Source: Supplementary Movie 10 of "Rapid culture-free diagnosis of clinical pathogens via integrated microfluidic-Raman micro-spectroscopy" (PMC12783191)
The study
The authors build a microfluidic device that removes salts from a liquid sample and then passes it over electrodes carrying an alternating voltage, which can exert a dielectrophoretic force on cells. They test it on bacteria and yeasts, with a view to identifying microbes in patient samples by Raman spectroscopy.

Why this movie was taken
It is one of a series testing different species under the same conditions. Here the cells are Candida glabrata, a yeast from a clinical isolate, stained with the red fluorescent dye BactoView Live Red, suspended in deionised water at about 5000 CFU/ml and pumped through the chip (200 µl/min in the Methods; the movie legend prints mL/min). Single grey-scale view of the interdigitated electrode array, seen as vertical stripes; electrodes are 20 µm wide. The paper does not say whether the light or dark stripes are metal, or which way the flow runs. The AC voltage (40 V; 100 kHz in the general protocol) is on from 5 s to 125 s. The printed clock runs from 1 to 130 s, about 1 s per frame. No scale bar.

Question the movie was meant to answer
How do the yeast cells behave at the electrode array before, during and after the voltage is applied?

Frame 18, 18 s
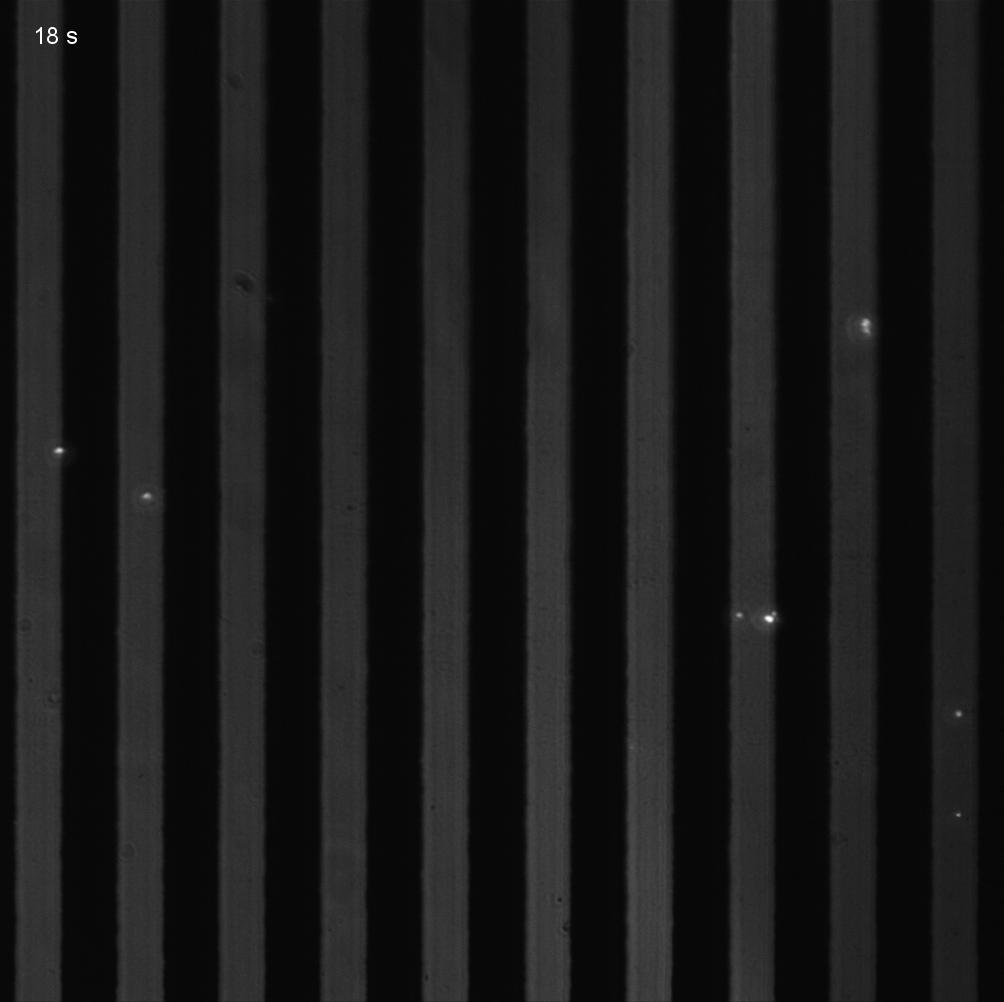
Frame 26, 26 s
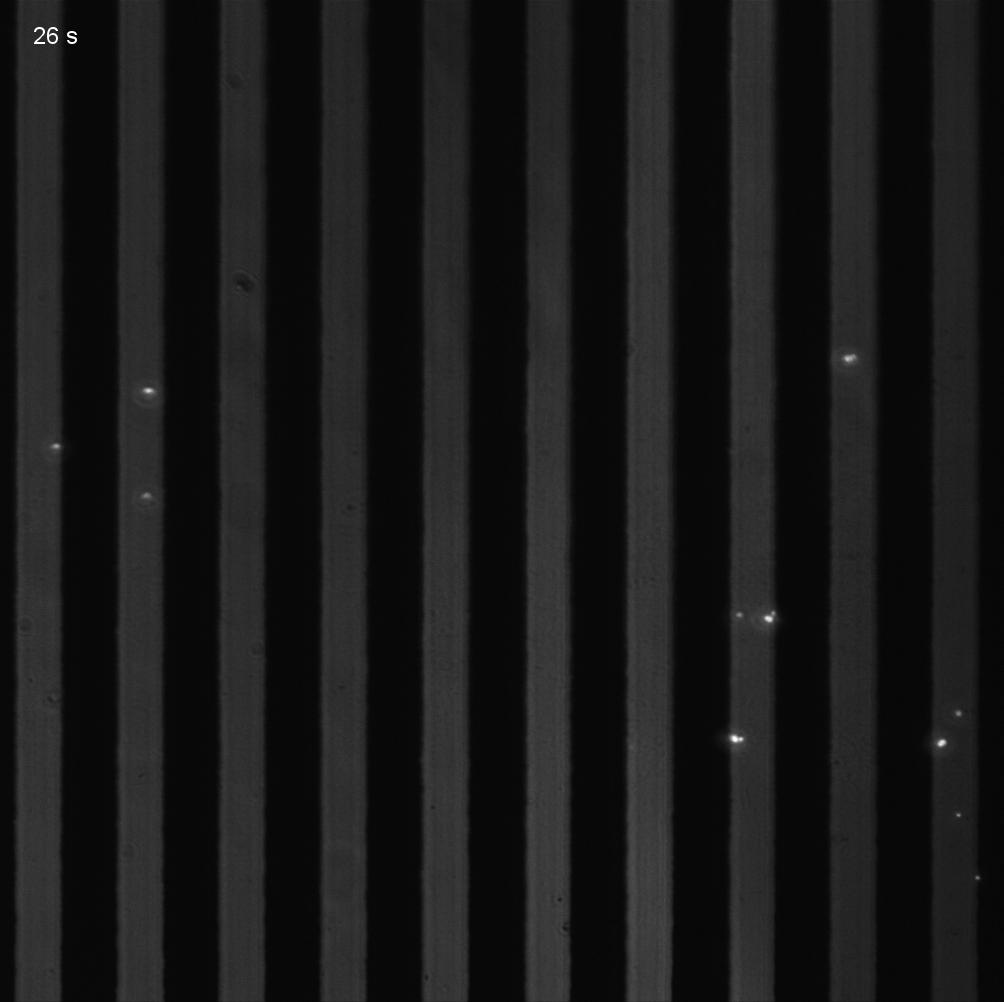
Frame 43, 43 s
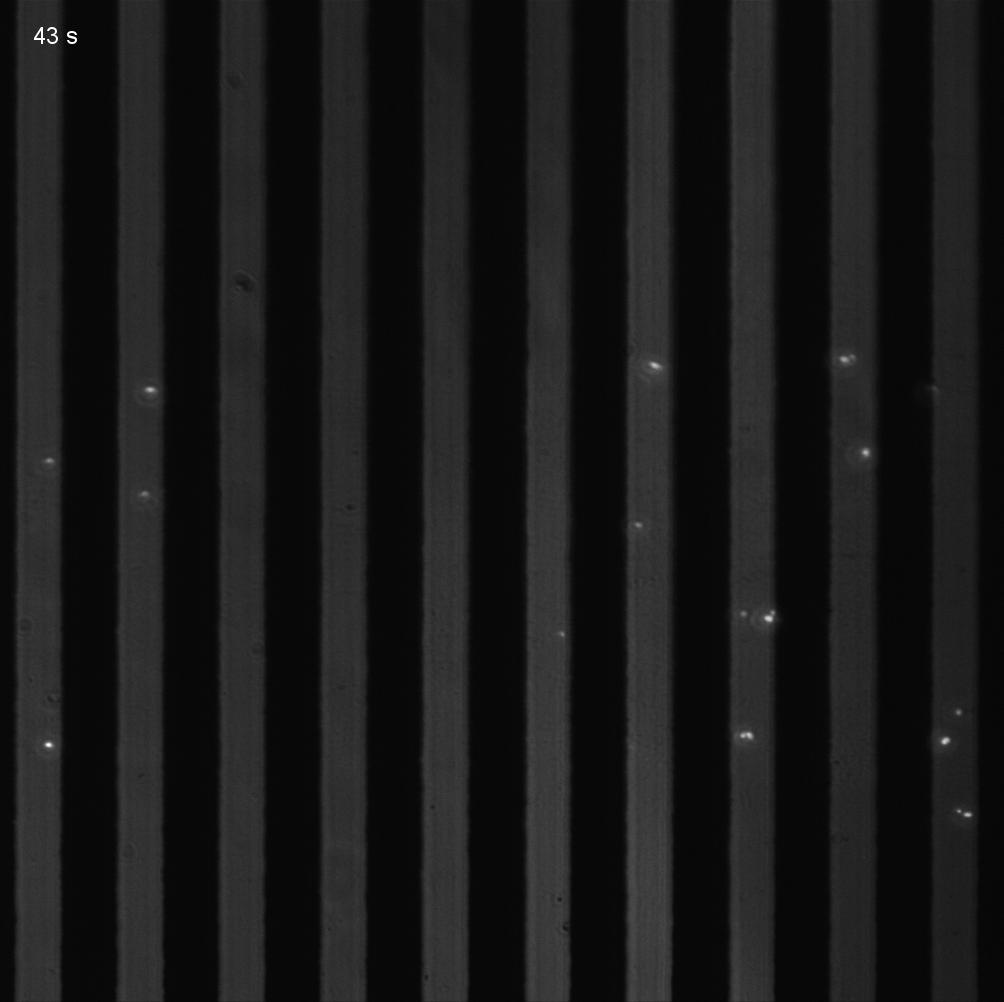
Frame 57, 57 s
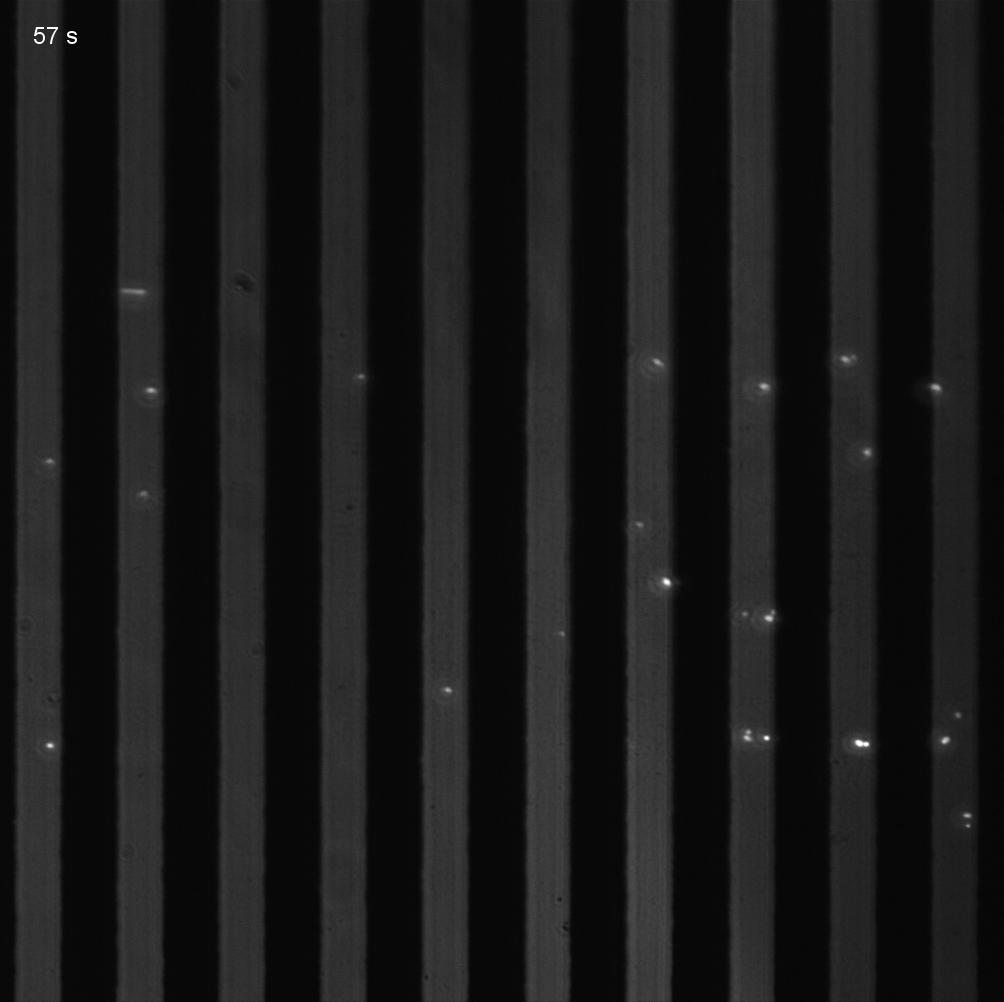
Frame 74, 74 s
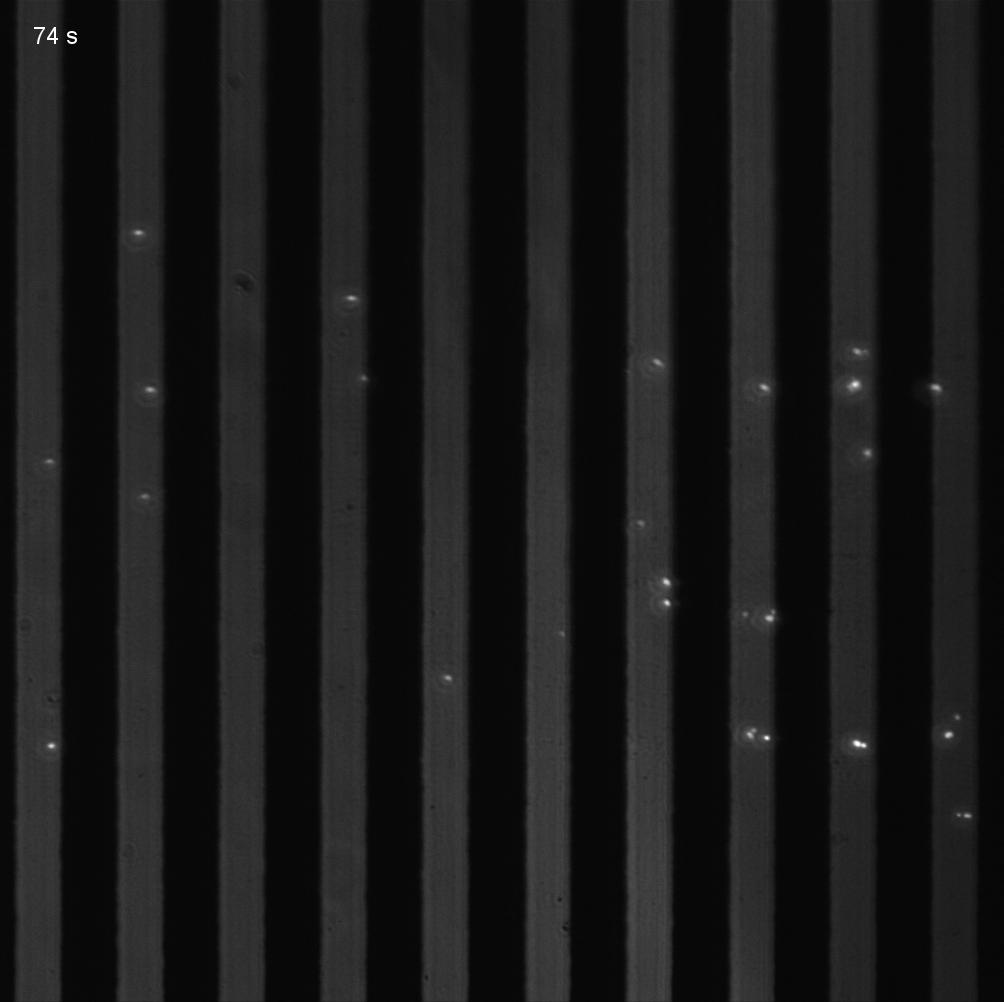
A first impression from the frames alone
Captured yeast fill only a middle band of the visible electrodes. By 114–126 s every captured group lies in roughly the middle three-fifths of each stripe's visible length. About the first quarter and the last sixth stay empty on all ten stripes, apart from one faint particle that appears nearer one end at about 12 s and slides inward. With thirty-five to forty groups, a uniform supply would be very unlikely to leave both ends bare. The electrodes look continuous, so uneven delivery is the simpler explanation. The yeast may cross the array as a focused stream, which would mean bulk flow across the stripes. Alternatively, flow at both ends may be too fast for capture. This bears on the flow direction, which the paper does not state.

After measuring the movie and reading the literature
Upstream electrodes focus yeast into a central band
The yeast land mainly in a central strip about 0.2 mm wide, most likely because, as the authors designed, V-shaped electrodes upstream herd cells to the middle of the channel before they reach the capture stripes.

The pattern is real, and the paper already gives the reason. What cannot be tested is the cause itself: no recording has the upstream electrodes off.

When the voltage stops nearly all captured yeast leave, so subtracting the off image from the on image marks the cells held by the field. In this movie 37 of 40 groups lie in the middle three-fifths of the stripes, with one in the first quarter and none in the last sixth. Counting where cells first appear, 33 of 39 lie there, and the spread is far narrower than chance even without a late burst (P=1.4e-6). The band stays put between the two halves of the movie. Both ends are lit and quiet enough to reveal even the dimmest captured cell.

The first reader's wording needs narrowing. Three of 39 cells, not one, first appear near the lower end, where about six or seven would be expected. At least one moves inward; another cell elsewhere moves outward.

Central concentration repeats in five of five companion movies: C. albicans 30/30, C. parapsilosis 31/32, E. coli 99/101, S. capitis 37/39 and K. oxytoca 70/82 groups in the middle three-fifths. Bare ends do not hold in K. oxytoca, which has seven groups in the last sixth.

The text says a 20 mm chevron array ahead of the stripes directs cells to the channel centre. Supplementary Fig. S5b shows the chevron's end facing a patch of E. coli, with bare stripes above and below. The few plastic beads in Fig. S6 also land in the area facing it, which points to the device rather than biology. Flow crosses the stripes (Fig. 2a). The frame spans about 0.4 mm of a channel given as 1 or 2 mm wide. The reader's favoured idea, a focused stream crossing the stripes, is therefore supported. Against a sharp strip, the scatter in S5b is wider than here and in Fig. 4d reaches the image edge, so focusing is partial.

Fast flow at the ends is unlikely but unmeasured. The nearest other paper I opened, PMC6853802, shows chevron focusing to the centre with power on and off. Only the measured yeast distribution is left as new.

A possible two-lane supply shows in one C. parapsilosis movie (4 of 28 groups in the central third) but not in this C. glabrata movie (11 of 36), and was chosen after looking. Fig. S4 crops away the empty ends.

Verdict: real, repeated and the chip's designed behaviour; low interest.

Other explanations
1. Flow too fast for capture at both ends (about 4%). Not directly testable: no velocity map. Against: across the central 0.4 mm of a 1-2 mm wide, 30 um deep channel flow should be nearly flat (inference from established shallow-channel flow), and strays are held at 0.88-0.99 in other movies.
2. Illumination, focus or detection artefact (about 1%). End-zone noise and stripe brightness are similar to mid-field; captured spots are tens of times the end-zone noise. Halos on upper cells show slight focus variation, too little to hide cells.
3. Sliding to the middle after capture (about 2%). First-appearance positions already form the band (33 of 39), and one cell moves outward. A minor contribution is real: two of the three lower-end arrivals (frames 11, 26) were not there at the end.
4. Chance or clumped arrival (under 1%). P=1.4e-6 without the 98-101 s burst.

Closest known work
PMC12783191 (source, opened): same chip; central focusing stated, and shown for E. coli. Left as new: only a measured lateral distribution for yeast, a descriptive number.
PMC6853802 (opened): nearest other paper. Chevron interdigitated electrodes carry neural stem cells under pDEP to the channel centre, with cross-channel profiles with power on and off. Same principle and has the control missing here; different cells, much lower flow (3.5 ul/min), no downstream trap array.
PMC7911595 (opened): bacteria aligned on a narrow electrode rail by pDEP; different geometry.
PMC7281238, PMC6784380, PMC6780211 (search openings only): other dielectrophoretic focusing designs.

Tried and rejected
Detection against the starting background was dominated by slow brightness changes at stripe edges, giving false counts to the image ends (C. albicans 261, S. capitis 248 'spots'); replaced by on-minus-off differences with local background removal. That method omits cells that stay stuck after switch-off. E. coli at the lowest threshold (6) is noise-limited (220 spots, spread end to end); thresholds 10 and 20 agree (113 and 112). Two-component mixtures: favoured clearly only in C. parapsilosis. One script failed on syntax, rerun as a check. Flow direction from tracks not attempted at about 1 s per frame.

